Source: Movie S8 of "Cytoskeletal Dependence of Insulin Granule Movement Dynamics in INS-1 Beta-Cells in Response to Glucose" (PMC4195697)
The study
The authors film fluorescent insulin granules close to the plasma membrane of cultured INS-1 pancreatic beta-cells, before and after glucose stimulation, and use drugs that stabilise or depolymerise actin filaments or microtubules to test what each network does in granule movement.

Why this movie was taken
It is the actin-stabilisation condition. Cells express proinsulin-eGFP, which labels insulin granules (bright spots on dark, greyscale), and were treated with 1 µM jasplakinolide, which stabilises actin filaments, for 30 min before imaging. Actin itself is not labelled. Left panel: low glucose (2.8 mM, basal). Right panel: high glucose (20 mM, stimulatory), drug still present; cells in the study were imaged 3 to 20 min after glucose addition. TIRF microscopy at 37°C shows only about 150 nm next to the membrane. Acquired at 19 frames per second, playback stated as 5x real time; the real interval between the file's frames is not certain. No scale bar or clock.

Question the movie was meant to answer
How do insulin granules near the membrane behave in low and in high glucose when actin filaments are stabilised?

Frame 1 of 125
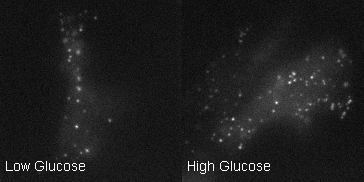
These INS-1 beta-cells store insulin in dense-core granules, and the proinsulin-eGFP spots are mainly those within about 150 nm of the plasma membrane, the pool from which fusion can occur. In beta-cells generally, glucose metabolism raises ATP, closes K-ATP channels, depolarises the membrane and lets in calcium, which triggers exocytosis. Microtubule motors carry granules over long distances, while cortical actin has long been described as both barrier and tether. The barrier role is debated, because disrupting or stabilising filaments each raised glucose-stimulated secretion in MIN6 cells and mouse islets [PMC10641669]. Jasplakinolide holds filaments polymerised and slowed tracked granules in other INS-1 work [PMC10731264], so the experiment asks whether granules still move and respond to glucose when filaments cannot turn over.

At the start, both conditions keep granules at the membrane, so stabilised actin has not emptied this zone. The low-glucose cell has a sparse population along a narrow footprint; at high glucose granules are more numerous, scattered singly, in small groups and in short rows near the cell edge. The footprints differ in shape and area, so the higher number cannot be credited to glucose. Bright spots are probably granules closest to the membrane or richest in cargo, dimmer ones deeper; the diffuse haze is probably deeper or unresolved eGFP. Mobility and fusion cannot be judged from one frame.

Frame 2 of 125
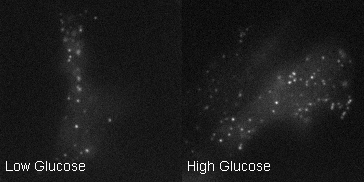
Nearly all granules held their places over this single step in both cells: in high glucose the tight central group keeps its arrangement and the row along the concave edge is still there, while the low-glucose cell keeps its file along the narrow footprint. Staying put is what docked granules, or granules caged in a stabilised cortex, would do, and docked granules in untreated beta-cells also move little, so this is not yet evidence of a drug effect.

One labelled body breaks the pattern. Near the far edge of the high-glucose cell, above the edge cluster, a bright compact spot loses about a third of its central brightness and broadens slightly, while its total light hardly changes. The cargo is therefore spread over a larger area and not lost. A granule or small group moving out of focus, away from the membrane, would do this; release of labelled insulin is also possible and would next disperse and fade. One step cannot decide between them.

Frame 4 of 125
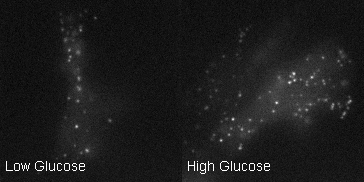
The labelled body near the far edge of the high-glucose cell keeps opening into a broad, dim disc. Its centre falls further while its rim brightens, and the total light stays level or rises slightly, so the label is being redistributed and not bleached or lost. Either a granule or small group is going out of focus as it leaves the membrane, or released cargo is spreading; cargo in the medium should now thin out and vanish, and it has not yet done so. Fusion therefore remains possible here but is not shown.

Most other granules in both cells are still held. In high glucose the central group keeps its geometry and the row along the concave edge stays in register, while in low glucose the file is unchanged. Any motion is smaller than the spacing between neighbours, as tethering or confinement in the stabilised cortex would produce. A very dim spot between the central group and the concave edge becomes easier to see, but it is too near the noise to count as an arrival.

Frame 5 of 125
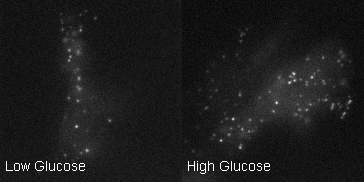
The high-glucose cell has now lost one compact bright spot: the body near the far edge has become a flat disc several granule-spots wide, with about a third of its starting central brightness but nearly the same total light. Its neighbours did not dim or blur in this way, so the whole cell did not go out of focus. A granule or small group leaving the membrane, or cargo spreading after release, both remain possible; whether the disc persists will help to tell them apart.

Otherwise both cells keep their near-membrane granules in place. In high glucose, the central group and the mid-footprint pair hold their spacing, and in low glucose the file along the narrow footprint is unchanged. Granules this steady are probably tethered or confined, but so few frames cannot show whether stabilised actin is responsible. The dim spots are less steady: of the two between the central group and the concave edge, one is now barely detectable, which fits a deeper granule bobbing at the limit of the evanescent field, or noise.

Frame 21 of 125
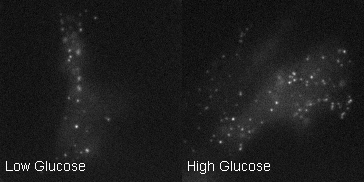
A few granules in both cells now move while most stay anchored, so stabilised actin has not completely immobilised the near-membrane pool. In high glucose, the dimmer granule of the mid-footprint pair shifts about one spot width away from its bright partner and then settles, while the partner stays put. In low glucose, the isolated granule beside the narrow footprint creeps a slightly shorter way inward. Such small shifts fit granules loose within a cage or on a slack tether better than sustained runs along microtubules.

Near the far upper edge of the high-glucose cell, a hazy cluster condenses and brightens, ending as one compact, bright granule beside a dimmer one. A granule probably moved closer to the membrane, though overlapping granules separating could contribute. It stays bright without a spreading cloud, so it looks like an approach, possibly leading to docking. The far-edge disc behaves as the reverse: it keeps roughly its size and total light throughout, whereas released insulin should have dispersed, so a labelled body that moved deeper is now likelier than fusion. Neither event can be credited to glucose.

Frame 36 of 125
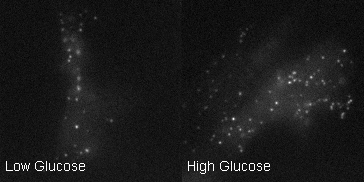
Most near-membrane granules remain caged or tethered, and the few that move make short displacements and stop. In low glucose, the isolated granule beside the narrow footprint reverses its earlier inward creep: within about three frames it steps outward by a little over one spot width, then holds. A faint companion stays behind on its inner side, so two overlapping granules have probably separated. Such a step and pause fits escape from one confining site into another, or a brief motor pull, better than a sustained run.

In high glucose, two closely spaced granules at the top of the central group shift their alignment without leaving, as if loosely held. The granule that brightened at the upper edge stays put and compact, which supports capture near the membrane, while its dim neighbour fades, probably by moving deeper. I see no flash that would suggest fusion, and confined motion at both glucose levels gives no clear glucose effect so far.

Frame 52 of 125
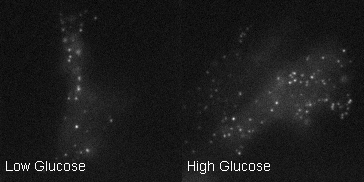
Several granules in the high-glucose cell now relocate, so stabilised actin still permits short moves. At the lower end of the footprint, a bright granule holds still, then travels nearly three spot widths in about six frames toward a stationary neighbour and settles beside it. It dims on the way, probably by moving slightly deeper, but can be followed, so this is not fusion. Within the same few frames, the outermost granule swings inward, then back past its start, and pauses about one and a half spot widths farther out. The two move in opposite directions while most neighbours stay fixed, so cell drift cannot explain them; a local disturbance, separate motor pulls or hops between actin cages could. Beside the central group, a dim granule rises from haze into a compact spot, probably approaching the membrane.

In low glucose, the file keeps its arrangement, but the isolated granule's companion swings around it by more than a spot width, as a granule on a short tether might. This still hints at larger moves in high glucose, but a few granules in one cell are too few to credit to glucose.

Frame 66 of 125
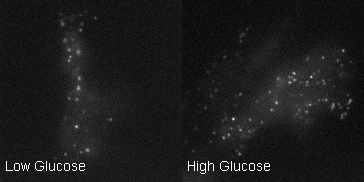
Stabilised actin also permits short relocations at basal glucose. In the low-glucose cell, a granule near the top of the narrow footprint holds still, then moves about two spot widths along the cell edge in only a few frames, to a stationary neighbour, and stays beside it. This pause, step and recapture resembles the earlier high-glucose move, so it weakens my hint that mobility was higher in high glucose. A brief motor pull or a hop between actin cages could produce it. The isolated granule's companion also swings back to its inner side.

In high glucose, the granule that stopped beside its neighbour at the lower end edges slightly away and brightens, probably rising a little while still loosely held. The dim granule that had risen beside the central group sinks back into the haze without a flash, so its stay at the membrane was a short visit. The broad disc near the far edge, left when a compact spot opened out at the start, also dims late in the interval. It had lasted far longer than released cargo should, so retreat of a deeper labelled body is the likelier reading.

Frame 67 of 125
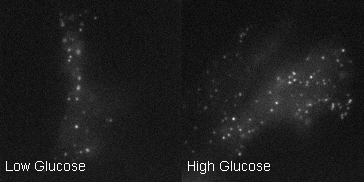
The near-membrane granules stay anchored in both cells over this single step. In high glucose, the central group, the mid-footprint pair and the row along the concave edge all keep their spacing, and in low glucose the file of granules along the narrow footprint is unchanged. The granules that had recently relocated show no new step, so their moves still read as brief excursions between longer pauses.

The only possible change is in the high-glucose cell, where a diffuse patch below the granules near the concave edge becomes slightly easier to see. It has no compact centre and did not follow the loss of a bright granule, so it is more likely deeper, unresolved eGFP, or simply noise, than cargo spreading after fusion. One step cannot decide this. The stillness fits tethering or caging, but it does not separate an effect of stabilised actin from ordinary docking, or one glucose level from the other.

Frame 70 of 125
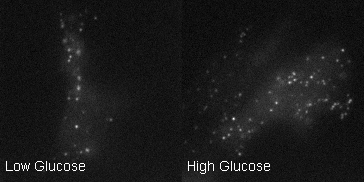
In the high-glucose cell, a few granules in the cluster beyond the end of the concave edge are rearranging locally while the rest of the pool stays held. Two or more granules that overlap in an upright, elongated spot tilt and draw apart over successive frames into a short diagonal row reaching toward their neighbours. Each moves only about a spot width and none leaves the cluster. Loosely tethered granules shifting within a cage, or one being briefly pulled by a motor, would both produce this; a granule rising from just below could also add to the row.

Elsewhere, the central group and mid-footprint pair keep their spacing, so drift of the whole cell does not explain the change. The low-glucose file of granules is also unchanged. The diffuse patch I noted near the concave edge does not strengthen or spread, which fits deeper eGFP or noise better than released cargo. I see no fusion, and this one rearrangement does not separate the glucose conditions.

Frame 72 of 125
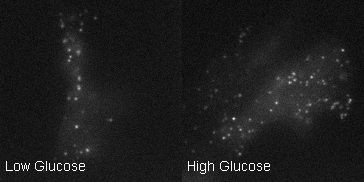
Most granules in both cells remain anchored, and the changes here are small local shifts within the held pool. In low glucose, one granule of the side-by-side pair just below the file edges toward its dimmer neighbour in two successive small steps, less than a spot width in total. The neighbour and the bright granule farther down stay put, so drift of the cell does not explain it. Slack in a tether or diffusion within a loose actin cage would be enough; a motor pull is not required.

In the file just above, an elongated spot begins to resolve into a brighter and a dimmer part, probably two overlapping granules shifting slightly. The faint companion beside the isolated granule is still there, which supports my earlier idea of a second granule, although in single frames it is close to the noise.

In high glucose, the main groups hold their spacing and the edge cluster shows at most slight jostling. A dim granule lying outside the upper-edge group moves inward by most of a spot width while its neighbours stay, as another loosely held granule would. Neither cell shows a fusion-like flash or spread.

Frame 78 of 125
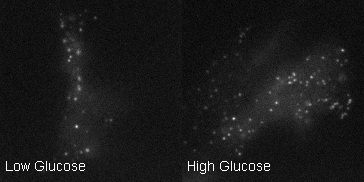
The low-glucose cell's granules remain held at the membrane, with changes confined to small wandering and brightness. Beside the narrow footprint, the isolated granule's faint companion stays on its inner side throughout, moving only slightly around it; its flicker in single frames is no larger than the noise. A spot this persistent supports two separate granules held close together, while the main granule stays put and dims slightly.

In the lower part of the file, an elongated spot keeps its upper and lower parts, more clearly separated in some frames, so two overlapping granules are shifting by less than a spot width. The dimmer member of the side-by-side pair weakens toward the end without flash or spread, which fits slight retreat better than fusion.

In high glucose, the main groups keep their geometry. The dim granule outside the upper-edge group continues its short inward drift and then stops among its neighbours, while the bright granule above it stays put, so a short relocation ends in recapture. The stillness elsewhere does not separate stabilised actin from ordinary docking.

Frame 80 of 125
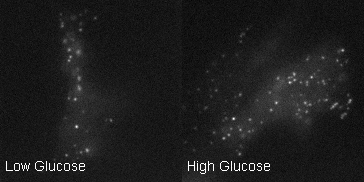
Granules in the high-glucose cell are shifting in depth at fixed sites, so stabilised actin has not locked them vertically. Near the concave edge, a hazy spot beside a stationary granule condenses over two successive steps into a compact granule as bright as its neighbour or brighter. Its centre shifts only slightly while the neighbour stays put, so it probably rose toward the membrane, where the evanescent field is stronger. The neighbour dims by about a quarter as it appears, so part of the change could be two overlapping granules drawing apart. It stays compact without a spreading cloud, so this looks like an approach, and whether it docks is not yet known.

At the upper edge, a dim companion emerges beside the bright granule captured earlier, possibly another small rise. The edge cluster's diagonal row looks more continuous, consistent with loosely held granules jostling. The central group holds its geometry.

In low glucose, the dimmer member of the side-by-side pair is clear again, supporting fluctuation in depth or noise over lasting retreat. I see no fusion in either cell, and these small changes do not establish a glucose effect.

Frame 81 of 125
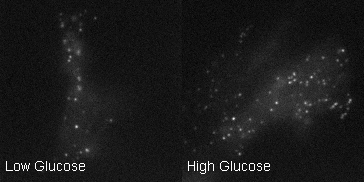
Both cells keep their near-membrane granules in place over this single step, and the changes are no larger than the flicker between neighbouring frames. In low glucose, the upright pair near the top of the narrow footprint, the side-by-side pair and the bright granule farther down all hold their spacing. The lowest elongated spot of the file looks a little more two-lobed, which fits two overlapping granules jostling within a loose cage or tether. The faint companion of the isolated granule is harder to see in this one frame, which is within the noise.

In high glucose, the granule that recently rose near the concave edge is still compact, so it has at least not retreated at once. The dim companion at the upper edge is slightly weaker but still present, so the small rise there is neither confirmed nor undone. I see no flash or spreading cloud to suggest fusion, and this stillness does not distinguish stabilised actin from ordinary docking.

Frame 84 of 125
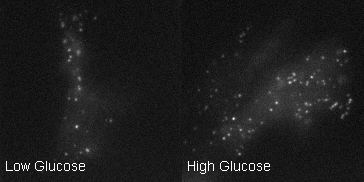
The granule captured earlier at the upper edge of the high-glucose cell is still loosely held. It creeps outward by a little under one spot width in small successive steps, while the dimmer granules below it stay in place, so drift of the whole cell is unlikely. It stays compact, which fits slack in a tether or motion within a loose actin cage. My reading of stable capture there should be softened to confinement near the membrane. The dim companion it leaves behind turns hazier, as a granule sinking a little would.

Between that granule and the edge cluster, the broad hazy disc that has wandered there since the start brightens again after a brief dip. It recovers gradually, with no flash or loss of a bright granule, so it is probably a deeper labelled compartment or several unresolved granules coming slightly nearer the membrane; released cargo would be expected to spread and fade.

The central group and mid-footprint pair keep their spacing. In low glucose the file also holds, and the isolated granule's companion keeps its place beside it, supporting two separate granules.

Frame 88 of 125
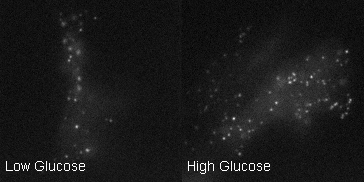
Near-membrane granules in both cells remain confined, and the few that move make steps of less than a spot width. In high glucose, the granule at the upper edge continues its slow outward creep while the dimmer granules below it hold position. Repeated small displacements in one direction fit a slow motor pull or a slowly shifting anchor a little better than random jostling in a cage, and the steps now add up to more than one and a half spot widths. The broad hazy patch near it persists without spreading, which supports a deeper labelled compartment over released cargo.

Near the concave edge, one of the two close granules dims until its neighbour dominates. It leaves no flash or cloud, so it has probably moved slightly deeper, and capture at that site was brief.

In low glucose, the lowest elongated spot of the file becomes hazier, as overlapping granules changing depth would do. A granule higher in the file shifts sideways by about half a spot width, dims by roughly a quarter and stays there, as if released from a site close to the membrane. The isolated granule's companion is visible throughout, strengthening the two-granule reading. I see no clear fusion.

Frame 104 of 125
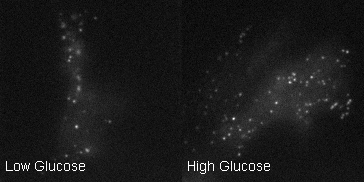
A deeper granule in the high-glucose cell has probably risen to the membrane beside the one that crept along the upper edge. A hazy spot at the creeping granule's former place condenses over a few frames into a compact, brighter spot. The outward creep then stops, and from about frame 99 the two begin to draw together, from nearly three spot widths apart to about two. Below them, a dim granule moves more than one spot width and ends beside a stationary neighbour. Near the concave edge, the site that had emptied lights up again, as a granule visiting the membrane repeatedly would. The broad hazy patch fades gradually; it had persisted too long to be released cargo, so retreat of a deeper compartment is likelier.

In low glucose, a granule in the upper file holds still, moves one to two spot widths along the cell edge in a few frames while becoming brighter and more compact, then stays near its new site. This second pause, step and recapture at basal glucose fits a brief motor pull or a hop between actin cages, with a small rise toward the membrane, and again shows that such moves do not require high glucose. Most other granules remain confined, and I see no clear fusion.

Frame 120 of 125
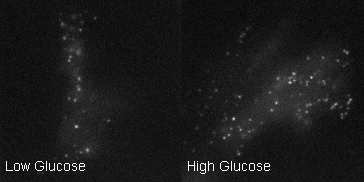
Stabilised actin still lets granules shift within small territories, and little of the near-membrane pool relocates. At the upper edge of the high-glucose cell, the recently risen granule and its bright neighbour close the remaining gap slowly, reach about one and a half spot widths by frame 112, and stay there. The neighbour dims but remains visible. The two dimmer granules below them also shift by about a spot width and begin to part, so loosely held granules are probably adjusting separately. The outward creep I followed there has not resumed, which weakens the case for a steady motor pull and favours wandering within a cage or on a slack tether.

In low glucose, the granule of the upper file that had shifted sideways fades to about half its brightness at nearly the same place, with no flash, probably by moving deeper. The lowest elongated spot resolves into a dim upper and a brighter lower part, supporting two overlapping granules. The isolated granule moves inward by about a spot width and partly back; its companion stays beside it and gives way by a similar small distance.

I see no clear fusion in either cell, though brief events could be missed. Confinement at both glucose levels fits stabilised actin limiting mobility, but without an untreated cell it does not show the drug caused it.

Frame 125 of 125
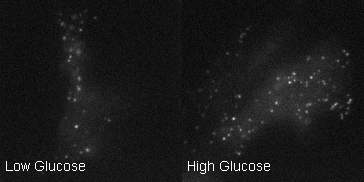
The near-membrane granules finish as they began, mostly held in place with small independent shifts. At the upper edge of the high-glucose cell, the two granules that had drawn together part slightly again over the last few frames, as the brighter one slips back toward the cell interior and dims. The two dimmer granules below them also move apart, by about half a spot width or more, while the brighter granule beside them stays fixed. These reversals support wandering on slack tethers or within a loose cage over lasting contact or a steady motor pull. The central group, mid-footprint pair and edge cluster hold their layout.

In low glucose, the isolated granule drifts a little outward again and its companion stays beside it, favouring a second, separately held granule. The file stays fixed.

I see no clear fusion. Across the movie, jasplakinolide-treated cells at both glucose levels retained mostly confined granules with occasional short relocations and depth changes. That fits limited mobility in a stabilised cortex, but one cell per condition, differing footprints and no untreated control here leave both the drug's effect and any glucose effect unproven.

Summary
INS-1 cells hold insulin granules in a thin layer beneath the plasma membrane. In beta-cells generally, actin there can tether or hinder granules, microtubule motors carry them farther, and glucose-driven calcium entry triggers fusion. Here jasplakinolide stabilised actin. Frame numbers serve as times because the true interval is uncertain.

In both cells most granules kept their places from frame 1 to 125, as in the high-glucose central group. A minority moved briefly and stopped. In high glucose, one granule travelled nearly three spot widths to a neighbour and another relocated outward by frame 52, and the edge cluster spread into a diagonal row by frame 70. In low glucose, granules stepped about two spot widths along the upper file by frames 66 and 104. Others changed depth: one bright far-edge body opened into a broad disc over frames 1–5, granules probably rose at the high-glucose upper edge by 21 and 104, and brief visits to the membrane zone occurred beside the central group (about 45–58) and at the concave edge (79–86 and again near 101). The two upper-edge granules drew together from about 99 to 112 and parted by 125. I saw no clear fusion; the far-edge disc kept its total light and lasted tens of frames, unlike released cargo.

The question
The movie answers it partly. With stabilised actin, near-membrane granules at both glucose levels were mostly confined, with occasional short relocations and apparent depth changes. Over at least 60 frames, about a quarter of trackable granules in low glucose (6 of 25) and a third in high glucose (21 of 63) ranged over more than one spot width. The typical range was larger in high glucose (about 0.7 against 0.4 spot widths), but granules of intermediate brightness showed no difference. The study's untreated movie, tracked the same way, had the same ordering with slightly larger typical ranges, and its cytochalasin D movie had larger ones still. That direction agrees with slower granules under jasplakinolide in other INS-1 work [PMC10731264], but the movies differ in length and compression. No glucose-linked fusion was evident. The high-glucose cell had more visible granules throughout, but its footprint was also larger. One cell per condition, no untreated cell in this movie and uncertain timing mean it cannot show that jasplakinolide caused the confinement or abolished a glucose response. Confined granules also need not mean less secretion: jasplakinolide raised glucose-stimulated secretion in MIN6 cells and mouse islets [PMC10641669].

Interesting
First, granules paused, stepped and stopped again, sometimes beside a stationary neighbour (frames 52, 66, 104). Two high-glucose granules moved in opposite directions within the same few frames (42–48). This could mean brief motor pulls between capture sites, or hops between actin cages. I am fairly sure of the steps, unsure of the cause. Tracking with labelled microtubules, with and without nocodazole, would test it.

Second, one low-glucose granule of the side-by-side pair closed about a third of the gap to its partner between frames 1 and 104, in small steps with a partial reversal between 52 and 66, while the partner and the bright granule below stayed fixed. A slowly moving anchor, remaining cortical flow or wandering in a loose cage could do this. I am moderately sure of the approach and unsure of the mechanism; two-colour TIRF of granules and actin, with and without myosin II inhibition, could test it.

Third, the isolated low-glucose granule split off a faint companion at about frames 21–27 that stayed within about two spot widths of it to the end, swinging around it between 39 and 69. The two may share a tether or a cage. I am fairly sure of the companion, because it persists when neighbouring frames are averaged, and unsure of the link. Faster imaging with labelled actin could test whether one filament cage holds both.

